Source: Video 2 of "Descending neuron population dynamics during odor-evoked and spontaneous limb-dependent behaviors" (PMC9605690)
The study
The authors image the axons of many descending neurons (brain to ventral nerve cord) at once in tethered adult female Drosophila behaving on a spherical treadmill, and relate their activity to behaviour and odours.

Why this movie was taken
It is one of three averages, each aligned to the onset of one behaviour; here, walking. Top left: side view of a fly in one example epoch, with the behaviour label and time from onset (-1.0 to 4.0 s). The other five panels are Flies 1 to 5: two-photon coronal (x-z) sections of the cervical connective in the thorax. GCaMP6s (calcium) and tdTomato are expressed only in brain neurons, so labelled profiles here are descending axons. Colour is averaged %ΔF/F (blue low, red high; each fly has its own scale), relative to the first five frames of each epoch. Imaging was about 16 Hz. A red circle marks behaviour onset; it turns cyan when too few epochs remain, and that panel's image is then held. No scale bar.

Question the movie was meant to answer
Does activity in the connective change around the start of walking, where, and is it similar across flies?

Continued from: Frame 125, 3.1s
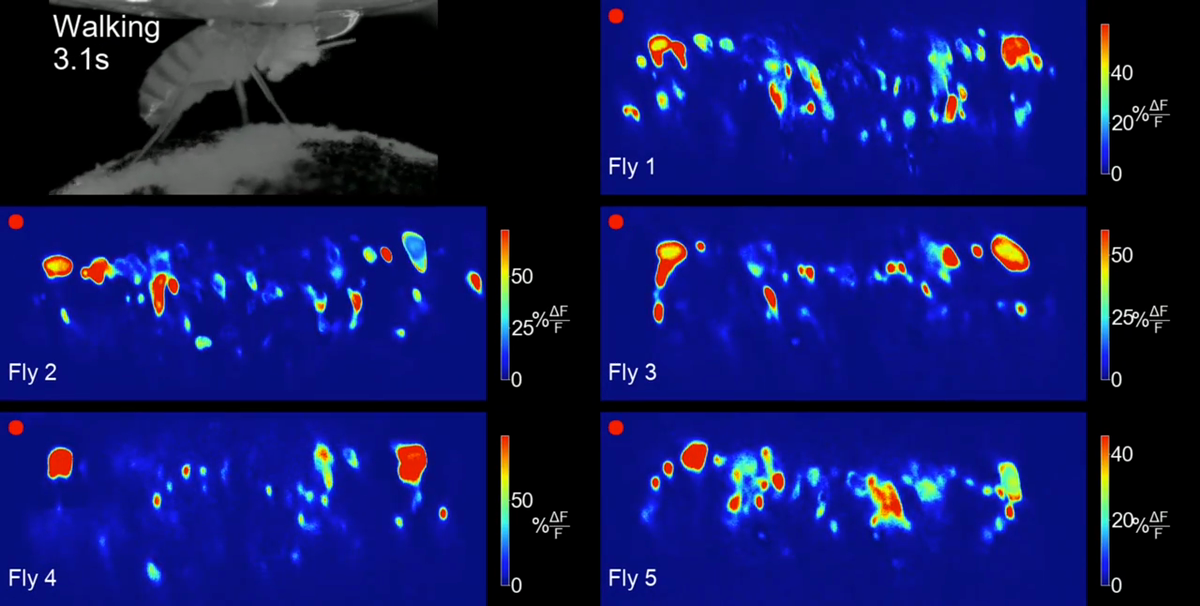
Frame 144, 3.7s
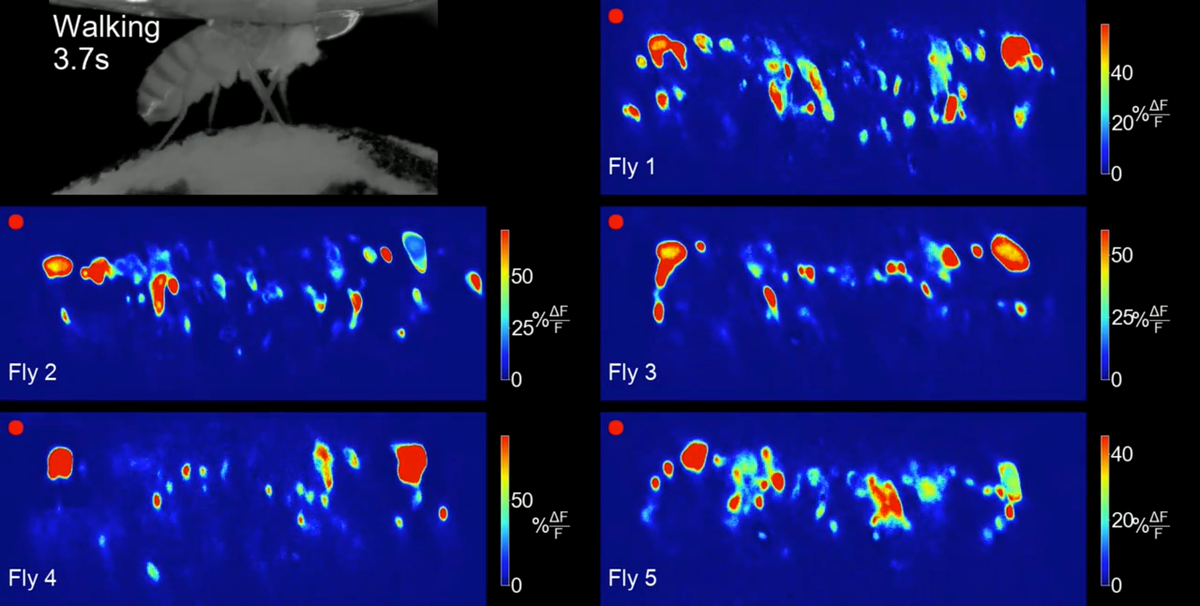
Descending neurons keep their walking-related activity through 3.7 s, with the same axons elevated in all five flies. Smaller axons in Flies 1 and 4 still gain by about a quarter to a third of their level, including Fly 1 profiles that were very weak in the first second and now reach 30-50% ΔF/F. Flies 2, 3 and 5 change less, and most large profiles sit near their limits.

Fly 2's ventral patch does not behave like an axon: it climbs to about 37%, then falls in two abrupt steps within about 0.1 s, to roughly 20% near 3.4 s and to zero by 3.5 s. GCaMP6s cannot decay that way, and neighbouring axons hold steady, so one or two epochs carrying the signal most likely left the average. They may have produced the whole rise.

The example fly holds a foreleg ahead, off the ball, until almost 3.5 s, replacing the other by about 3.4 s. The ball, which had rolled slightly forward until about 3.2 s, turns rearward again from 3.3 s and rolls fast by 3.5 s as stepping resumes, so the slowdown was probably a brief pause with a small backward movement. Descending activity can continue through such pauses, but the averages cannot test this.

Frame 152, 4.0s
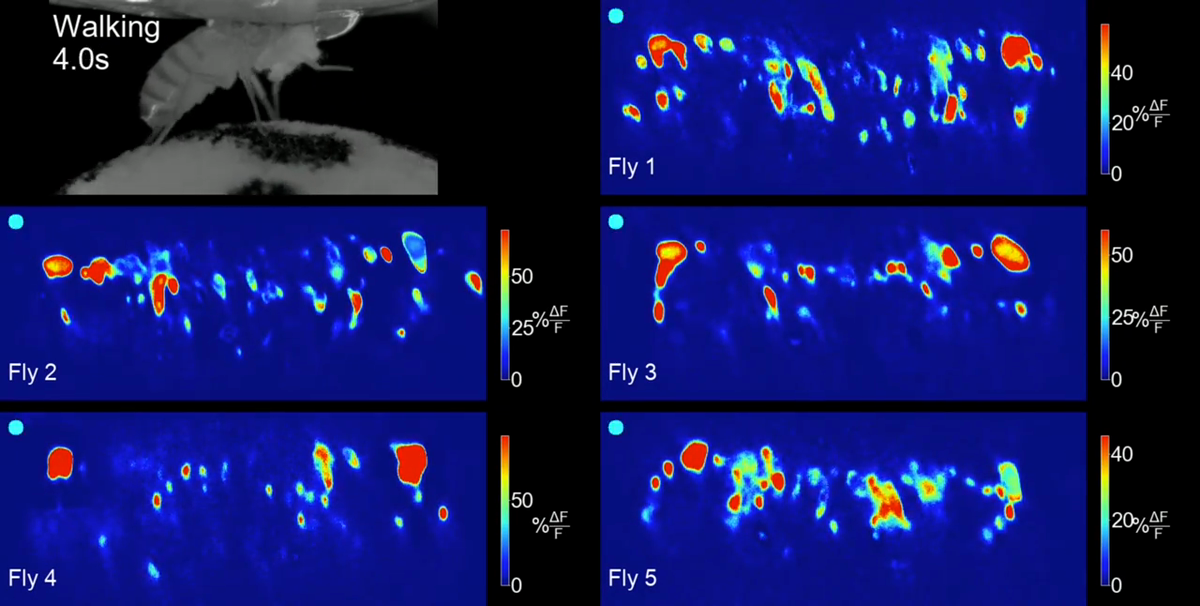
Descending neurons are still elevated in the same axons at 4 s, while the example fly swings a foreleg forward, plants it and lifts one again as the ball rolls steadily rearward. Walking and much of the population's raised calcium therefore persist together, as expected for continuing drive or feedback rather than a brief start command. Most profiles barely change, including Fly 5's medial group as a whole. Fly 4's small ventral profile fades from about 47% to 35% ΔF/F; reduced firing could explain this, but so could loss of epochs from the average. All five flies receive the too-few-epochs mark together, and only in the last frame, which suggests the end of the averaging window rather than five separate shortages. How calcium recovers after walking is not shown.

Across flies, activity rises before scored onset, spreads over medial and lateral axons, and persists, with unequal strength and timing. Whether it causes, accompanies or reports leg movement remains open from these averages.

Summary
Descending neurons carry brain signals through the cervical connective to leg circuits in the ventral nerve cord, and GCaMP6s reports their firing as slowly accumulating calcium. At -1.0 s all axons sit at zero, largely because these frames define baseline. By -0.6 s, discrete medial and lateral axons are rising in all five flies, before walking is scored. Nearly the same set keeps climbing through onset, without an abrupt step. By 0.9 s many axons are strongly elevated, and small axons and large lateral profiles go on gaining together to 2.5 s and, in Flies 1, 3 and 4, beyond 3 s; Fly 5 mostly levels off. A few axons differ, joining late or declining. Activity is still high at 4.0 s, where the averages end. The long rise fits sustained drive, arousal or movement feedback better than one brief start command. The example fly moves a foreleg before onset, then walks, with forward progress stopping or reversing near 0.8-1.0, 1.5-1.7 and 3.0-3.2 s, but this single epoch cannot be matched to the averages.

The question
The movie answers partly. Activity clearly changes: it rises before scored onset (-0.6 s), strengthens during walking (0.9 and 2.5 s) and remains high at 4.0 s. It occurs in discrete profiles across medial and lateral connective, mostly in the dorsal half (about 70-80% of the late signal), with less ventrally. The broad pattern and a strong lateral pair recur in all five flies, but amplitude, timing and medial patterns differ. Individual scales and unidentified axons prevent exact matching. Decreases are hidden below zero and further growth above each limit. The averages cannot show whether firing precedes leg movement in single epochs, causes walking, or how it recovers afterward.

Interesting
1. Most axons, large and small, climb in similar proportion for over 2 s: at onset both groups stand at roughly half their 0.9 s level. A shared walking or arousal signal could drive them, or averages could drift toward longer, more vigorous bouts. The pattern is fairly certain, its cause is not. Averaging only epochs longer than 4 s, sorted by walking speed, would separate these. Fly 2's ventral patch, which vanishes in two abrupt steps near 3.4-3.5 s, shows that lost epochs can reshape the average.

2. The lateral pair is unequal in Flies 2 and 5: one side rises strongly while the other stays low. This could reflect turning bias, or merely baseline fluorescence. In other work, left-right activity differences in several descending cell types track turning (PMC12778575), but whether these profiles belong to such cells is unknown. Confidence in turning is low. Sorting epochs by left and right turns should reverse the imbalance if turning drives it.

3. The example fly draws in and lowers a raised foreleg from -1.0 to -0.9 s and lifts and replaces one at about -0.5 to -0.2 s, while the averages rise. Early activity might partly accompany small movements. This is tentative, from one epoch. Aligning calcium to the first tracked leg movement, excluding epochs with earlier twitches, would test it.

